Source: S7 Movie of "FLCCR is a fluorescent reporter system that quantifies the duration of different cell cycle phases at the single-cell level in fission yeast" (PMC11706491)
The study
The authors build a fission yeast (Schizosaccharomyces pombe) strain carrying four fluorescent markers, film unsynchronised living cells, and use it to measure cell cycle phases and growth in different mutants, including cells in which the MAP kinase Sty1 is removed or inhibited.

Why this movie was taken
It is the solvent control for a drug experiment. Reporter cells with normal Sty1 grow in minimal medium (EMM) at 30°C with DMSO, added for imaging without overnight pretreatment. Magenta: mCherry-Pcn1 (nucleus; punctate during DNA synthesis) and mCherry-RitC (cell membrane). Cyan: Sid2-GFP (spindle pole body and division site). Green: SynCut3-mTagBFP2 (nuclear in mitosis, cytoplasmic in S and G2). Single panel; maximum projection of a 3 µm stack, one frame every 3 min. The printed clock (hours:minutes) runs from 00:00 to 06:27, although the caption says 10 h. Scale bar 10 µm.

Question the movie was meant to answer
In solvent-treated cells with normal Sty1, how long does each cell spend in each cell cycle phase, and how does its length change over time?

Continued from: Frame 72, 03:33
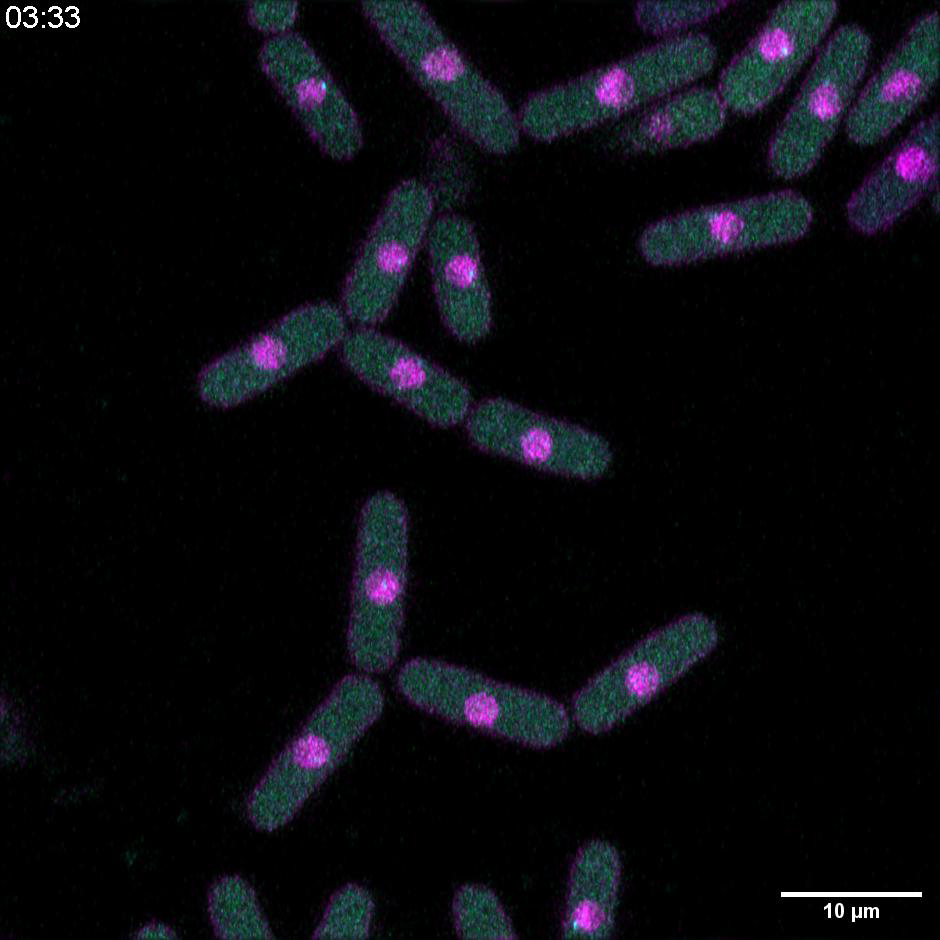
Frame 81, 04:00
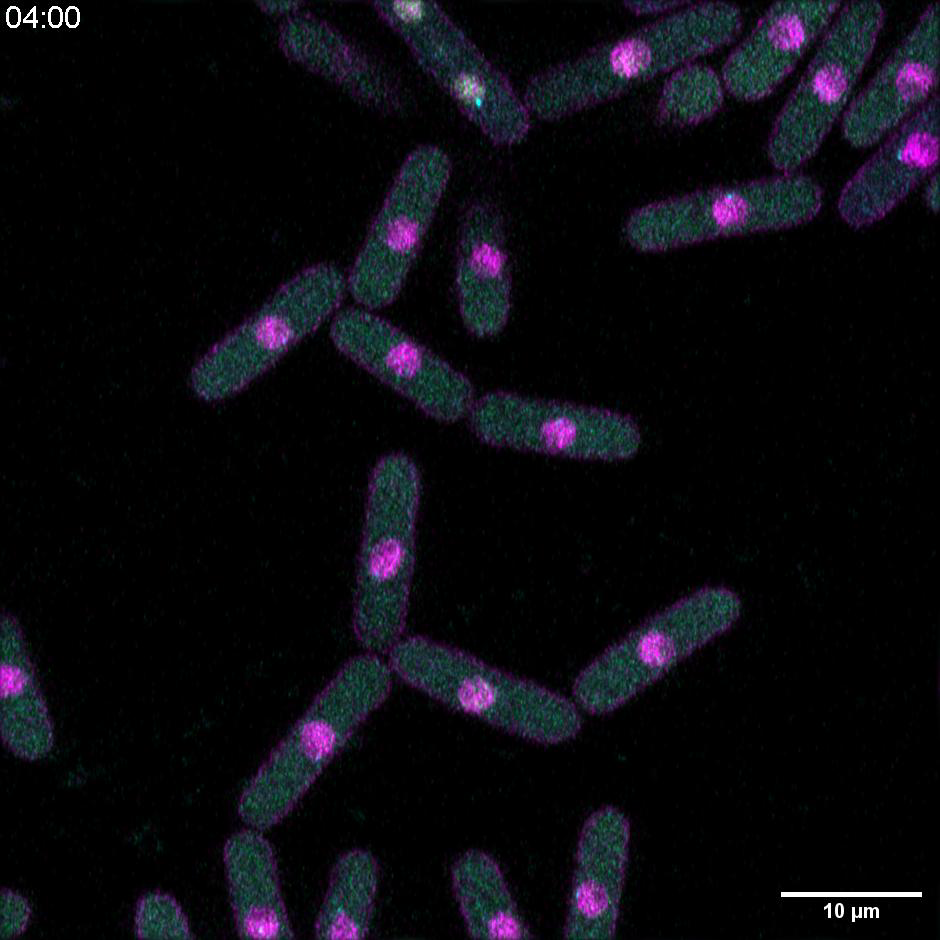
The upper pair's left-hand sister ends G2 and carries out mitosis, while most of its neighbours keep growing. Its SynCut3 is still mainly cytoplasmic at 03:42 but strongly nuclear by 03:48, as expected from a steep, self-reinforcing rise in Cdk1 activity. The nucleus stays single through 03:54 and stretches at 03:57; by 04:00 two nuclei lie about 7 µm apart, and the lower one has a Sid2-marked spindle pole facing the cell tip. SynCut3 is still in both nuclei and no Sid2 is visible between them, so septation signalling has not visibly reached the division site.

The right-hand sister, which I had flagged as near mitosis, is only now starting import: at 04:00, at about 16 µm, its nucleus first shows a clear SynCut3 excess and its cytoplasm begins to fade. It enters roughly 15 minutes behind its sister, so shared birth and similar length do not fix the moment of entry.

In the lower cluster, the middle cell, about 14 µm long, has a slight rise in nuclear SynCut3 at 04:00 and is probably starting import. The in-focus G2 cells lengthen by about 1–1.5 µm; the short vertical cell has tilted out of focus, so its apparent shortening is not shrinkage.

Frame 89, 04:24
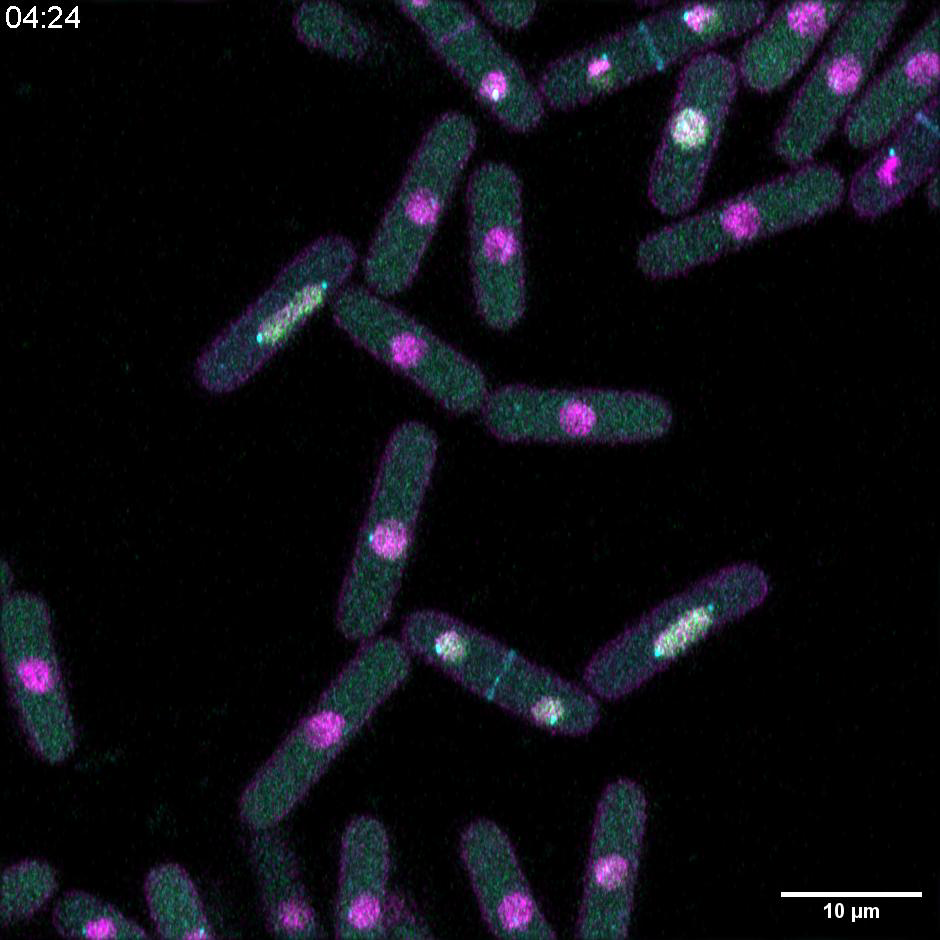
A new wave of mitosis spreads through the G2 cells, giving repeat measurements of M-phase timing. The middle cell of the lower cluster confirms the import suspected at 04:00: SynCut3 is strongly nuclear by 04:09, the nucleus stretches at 04:15, two nuclei stand apart by 04:21, and Sid2 crosses the middle at 04:24, the same order and pace as before. Its right-hand neighbour and the left-hand cell of the upper group follow, importing SynCut3 around 04:12 and stretching their nuclei between Sid2 poles by 04:24, probably by spindle elongation.

The upper pair's right-hand sister completes anaphase too, stretching its nucleus at 04:12 and recruiting Sid2 to its middle by 04:21. Both steps come about 15 minutes behind its sister, so the lag set at mitotic entry persists through M phase. The sister already has membrane across its middle and little Sid2 there; compact Pcn1 in both suggests S phase is starting.

The lower-left cell remains in G2 despite being longer than its dividing neighbours, so size alone still does not set entry. The short vertical cell regains its full outline, supporting tilt.

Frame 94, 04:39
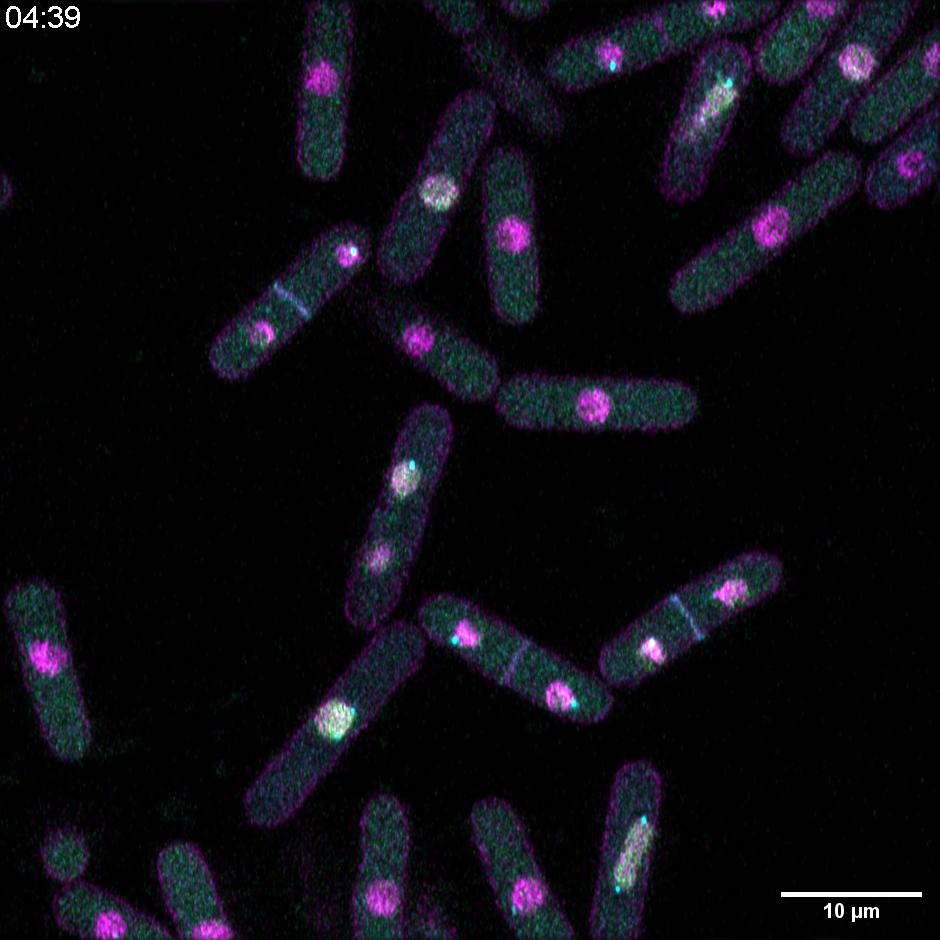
The wave of mitosis spreads while its leading cells turn to septation. The two cells that were stretching their nuclei separate them together by 04:27, but Sid2 appears at the division site by about 04:30 in the upper one and only by 04:36 in the lower. Anaphase timing therefore does not rigidly set septation signalling; a low initial signal could exaggerate the gap. SynCut3 is draining from both sets of nuclei but remains above the cytoplasm, while Pcn1 is already compact and uneven, suggesting S phase is starting. The middle cell largely loses division-site Sid2 by 04:39, after about 15 minutes.

The vertical cell above it imports SynCut3 from 04:27 and separates its nuclei by 04:39. An upper-right cell, strongly SynCut3-positive since 04:24, stretches its nucleus only at 04:39, 15 minutes later where its neighbours needed about 9–12; spindle assembly or chromosome attachment may have taken slightly longer.

The lower-left cell finally begins SynCut3 import at about 04:33, near 17 µm, at the same moment as an upper-group cell near 15 µm. The horizontal G2 cell keeps growing, by about 1 µm.

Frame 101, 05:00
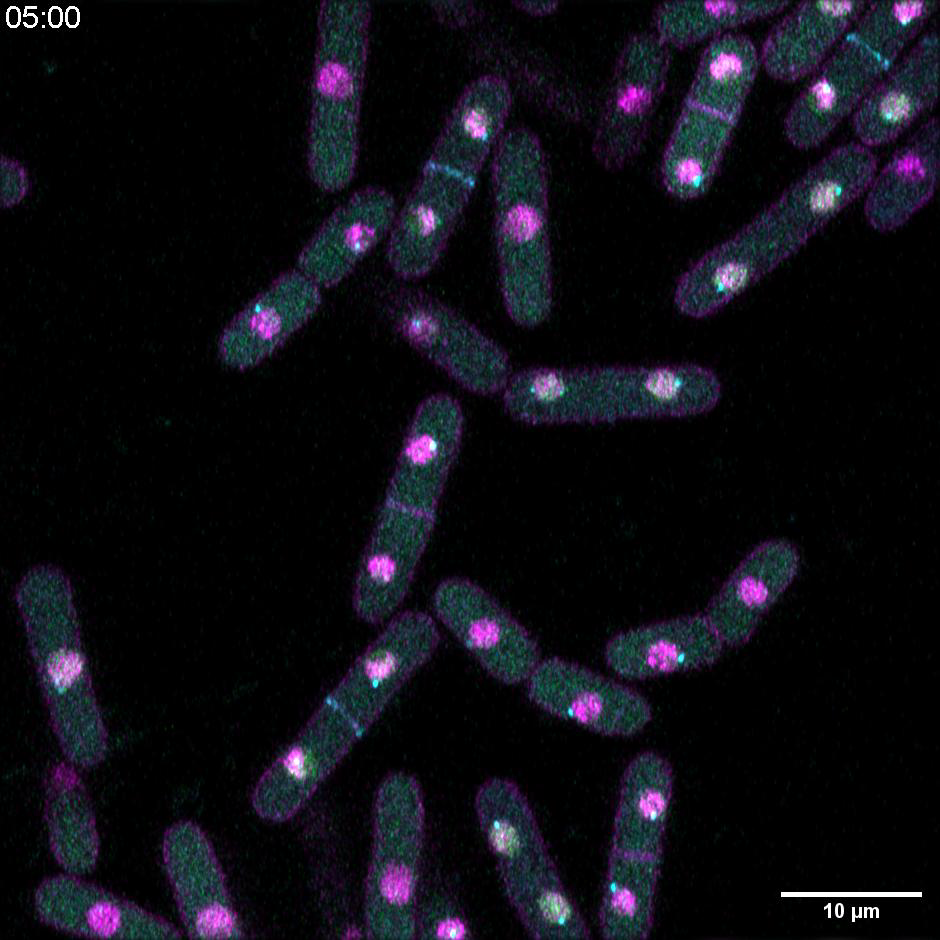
The same mitotic program runs on in cells of clearly different length. The horizontal cell, about 15 µm long, and the diagonal upper-right cell, nearly 18 µm, both import SynCut3 around 04:45 and separate two nuclei by 04:57. In the horizontal cell the nuclei move from about 5 to 8 µm apart in the next 3 minutes, roughly 1 µm/min, as expected if the spindle is elongating in anaphase B.

Early mitosis keeps a similar pace in the lower-left and upper-group cells. They began import together, and their nuclei stretch at 04:45 and 04:48 and separate by 04:48 and 04:51, a difference of one frame. Size therefore seems to affect when mitosis starts more than how long its early part takes. Both then recruit Sid2 to the middle by 04:54.

The three earlier septating cells split by about 05:00, and their daughters' rounder Pcn1 suggests replication is ending. The far-left cell has begun import by 05:00, while the upper vertical cell, near 14 µm, keeps growing in G2.

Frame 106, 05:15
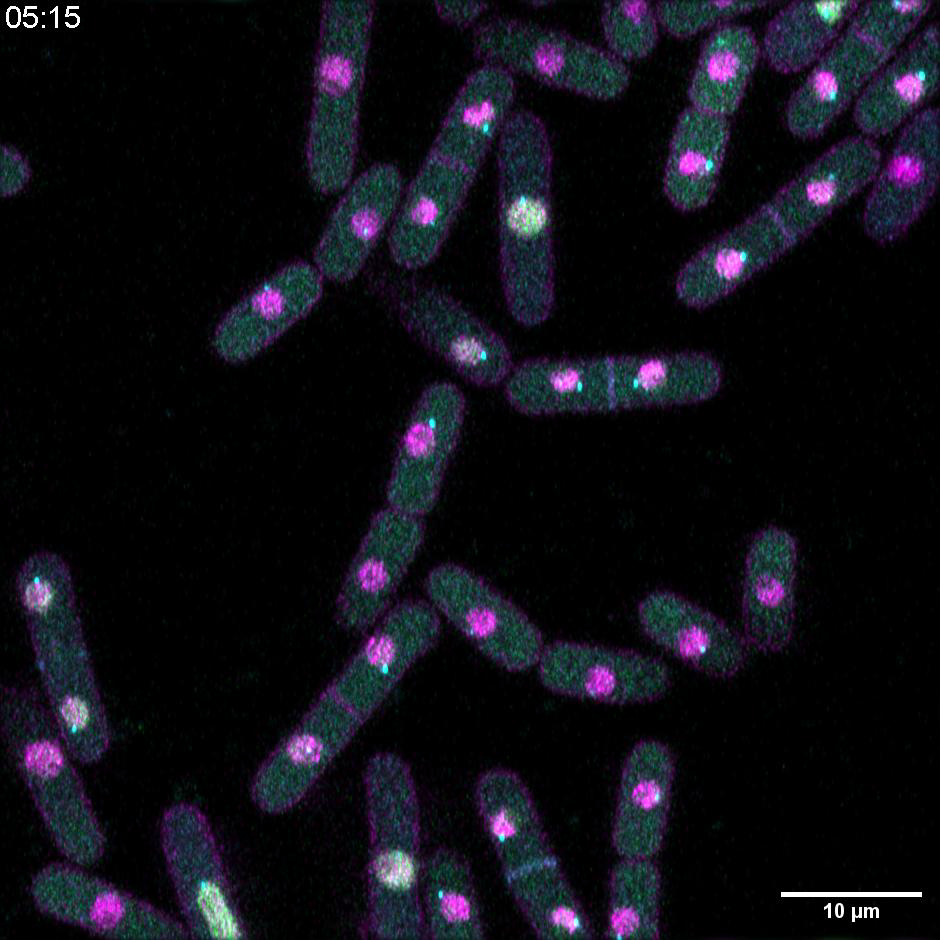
The horizontal cell passes from chromosome separation to septation, and probably into S phase. Sid2 crosses its middle by 05:03, within about 6 minutes of nuclear separation; SynCut3 is draining from the nuclei by 05:12–05:15 as Pcn1 condenses. The nuclei return from about 8 to 6 µm apart, and their Sid2 poles now face the septum rather than the tips. Microtubules formed near the division site after spindle breakdown may turn and position them.

The lower-left and upper-group septating cells lose division-site Sid2 by about 05:09, roughly 15 minutes after recruitment. The central vertical cell splits its septum by 05:15, as do a short upper-right cell and a cell at the lower edge.

In the far-left cell, the nuclei move from about 5.5 to 8.5 µm apart in 3 minutes, matching the earlier anaphase rate, and Sid2 reaches the middle's edges. The upper vertical cell ends G2 near 15 µm, importing SynCut3 around 05:09–05:15; two lower cells also enter mitosis.

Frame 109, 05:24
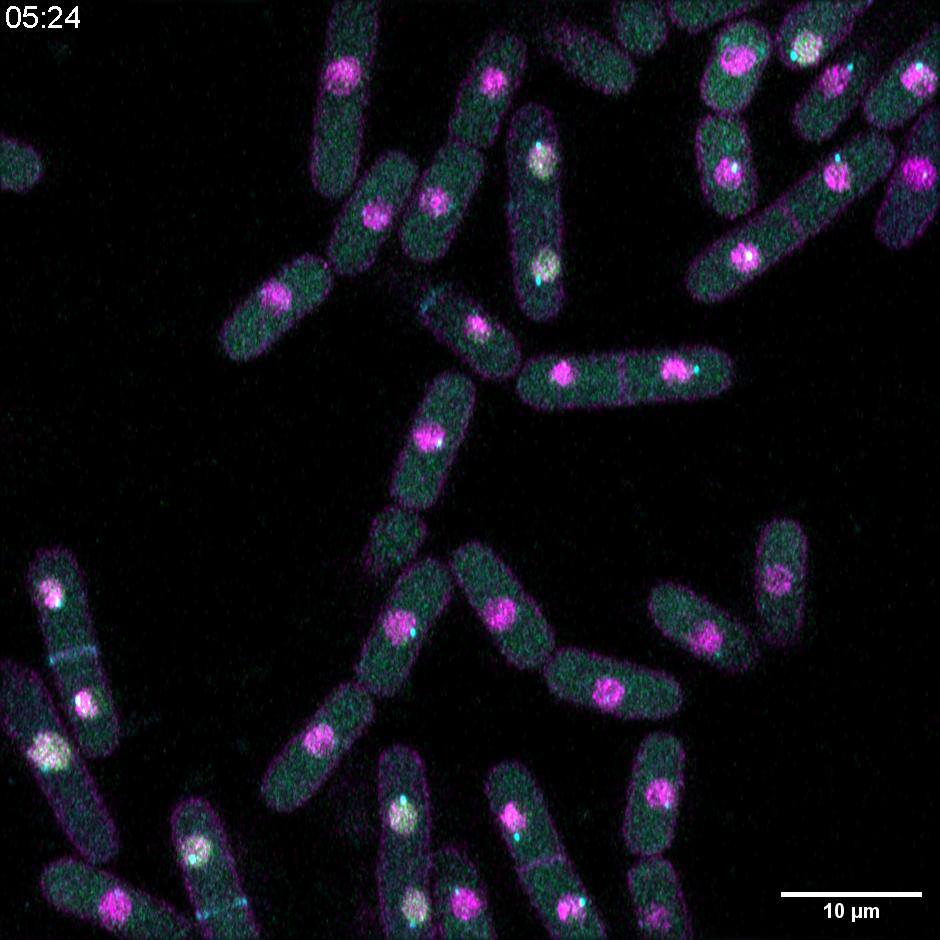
The upper vertical cell passes from mitotic entry through anaphase. Its Sid2-marked poles are about 3–4 µm apart at 05:18, 6 µm with a stretched nucleus at 05:21, and nearly 10 µm with two nuclei at 05:24, consistent with spindle elongation at about 1 µm/min. The lower-edge cell beside it in timing separates its nuclei by 05:24 too, and the lower-left G2 cell imports SynCut3 from about 05:18.

In the far-left cell Sid2 spans the middle by 05:18 and Pcn1 brightens, suggesting S phase begins, while SynCut3 has only started to decline in the nuclei. The horizontal cell loses division-site Sid2 by about 05:21, leaving membrane across it. Its nuclei spread back from 6 to 8 µm apart, toward the centres of the future daughters, and one pole now faces the tip, so the septum-facing orientation noted earlier was transient.

The lower-left and upper-group septating cells split by 05:21–05:24, about 12–15 minutes after Sid2 left.

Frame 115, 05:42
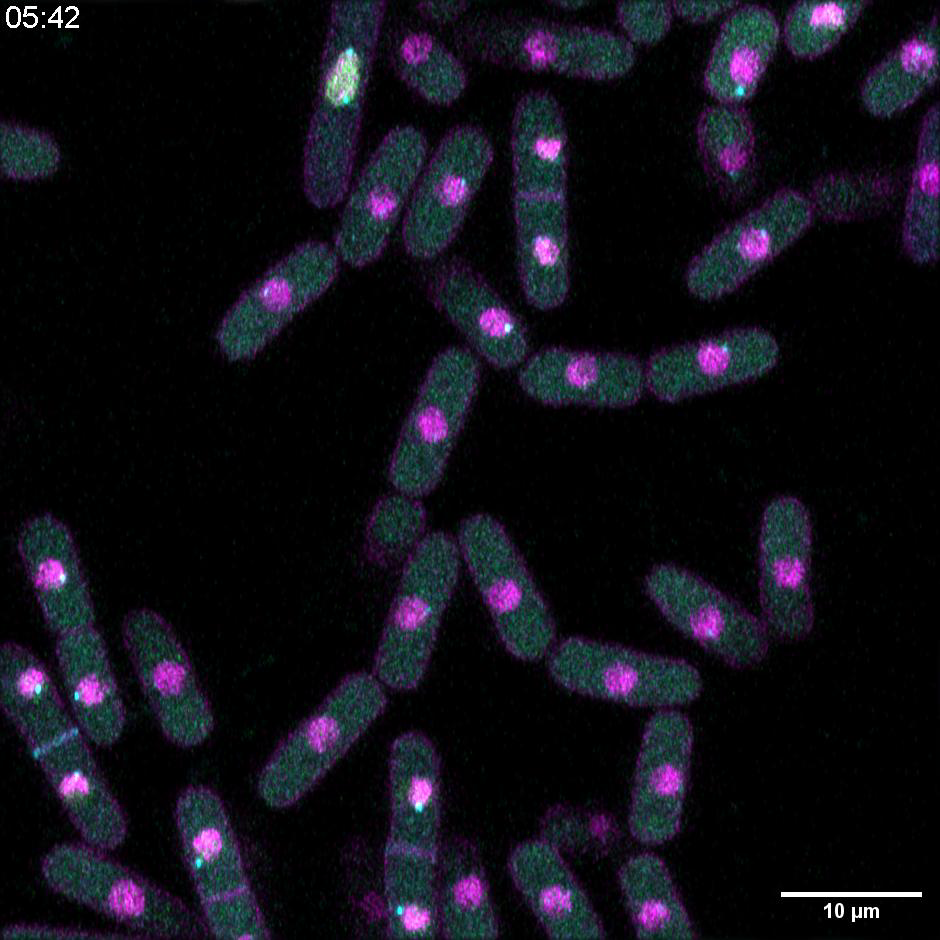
The lower-left cell completes mitosis and begins septation and probably S phase, while the cells ahead of it finish their septa. Its nucleus stretches between Sid2 poles at 05:27, two nuclei stand apart by 05:30, about 12 minutes after import, and Sid2 spans the middle by 05:36. By 05:42 SynCut3 has partly drained to the cytoplasm and Pcn1 is compact.

In the upper vertical cell, Sid2 crosses the middle from 05:27 and is gone by 05:42, leaving membrane there. The lower-edge cell recruits it clearly by 05:30 and has also lost it by 05:42, so residence is again about 12–15 minutes. The upper vertical cell stays near 15 µm, whereas the central G2 cells gain about 1 µm, supporting redirected growth.

The horizontal cell splits by about 05:33 and the far-left cell by 05:42. The long cell at the top edge imports SynCut3 by 05:36 and stretches its nucleus between Sid2 poles by 05:42. The extra cell beside the far-left pair moved into view rather than being born there.

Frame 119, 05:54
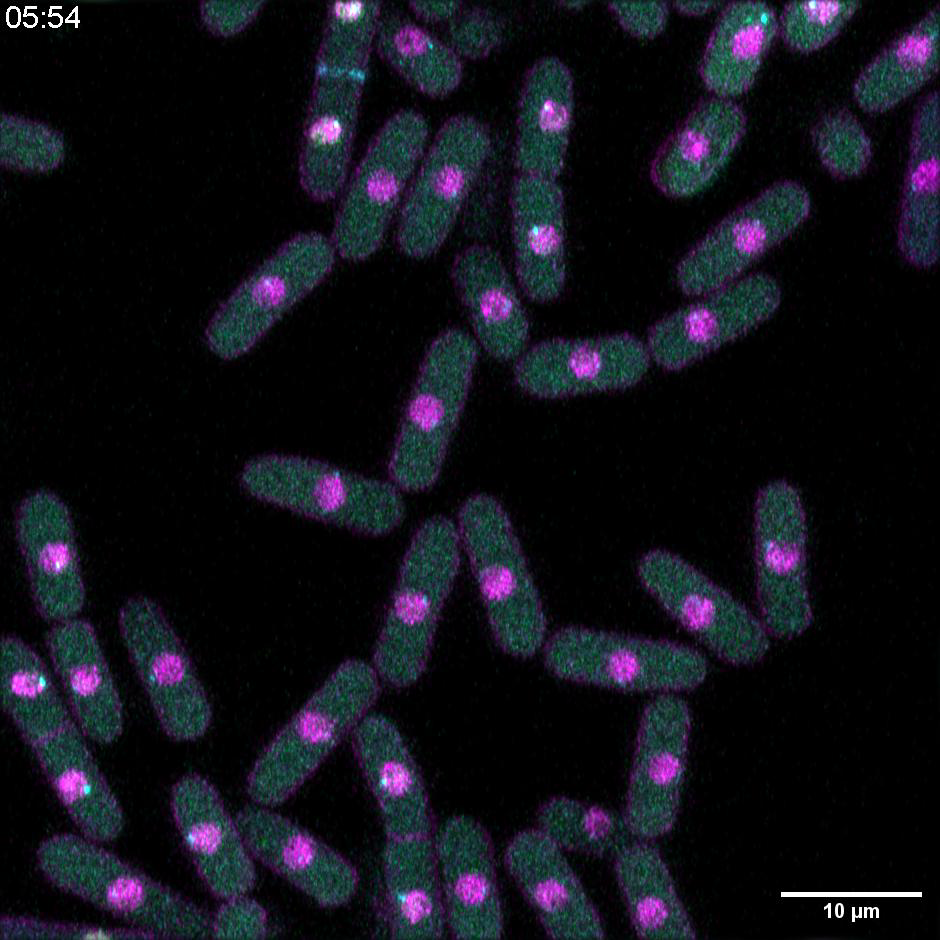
The upper vertical cell releases its daughters abruptly, about 12 minutes after Sid2 left its division site. Its halves stay joined at about 15 µm through 05:51; by 05:54 the septum is notched and end-to-end length has jumped by nearly 2 µm. That is far faster than tip growth, so turgor is probably bulging the new ends as the primary septum is digested, though slight tilting could contribute. Pcn1 becomes rounder, suggesting replication is ending. The lower-edge cell is bent at its septum, probably also splitting.

The top-edge cell elongates its nucleus by 05:45, separates two by 05:48 and recruits Sid2 to its middle by 05:51; some SynCut3 remains nuclear at 05:54. The lower-left cell loses division-site Sid2 by about 05:51, again after roughly 15 minutes, leaving membrane there.

The central G2 cells gain about 0.5–1 µm. The horizontal cell appearing below them tipped into focus rather than being newly born.

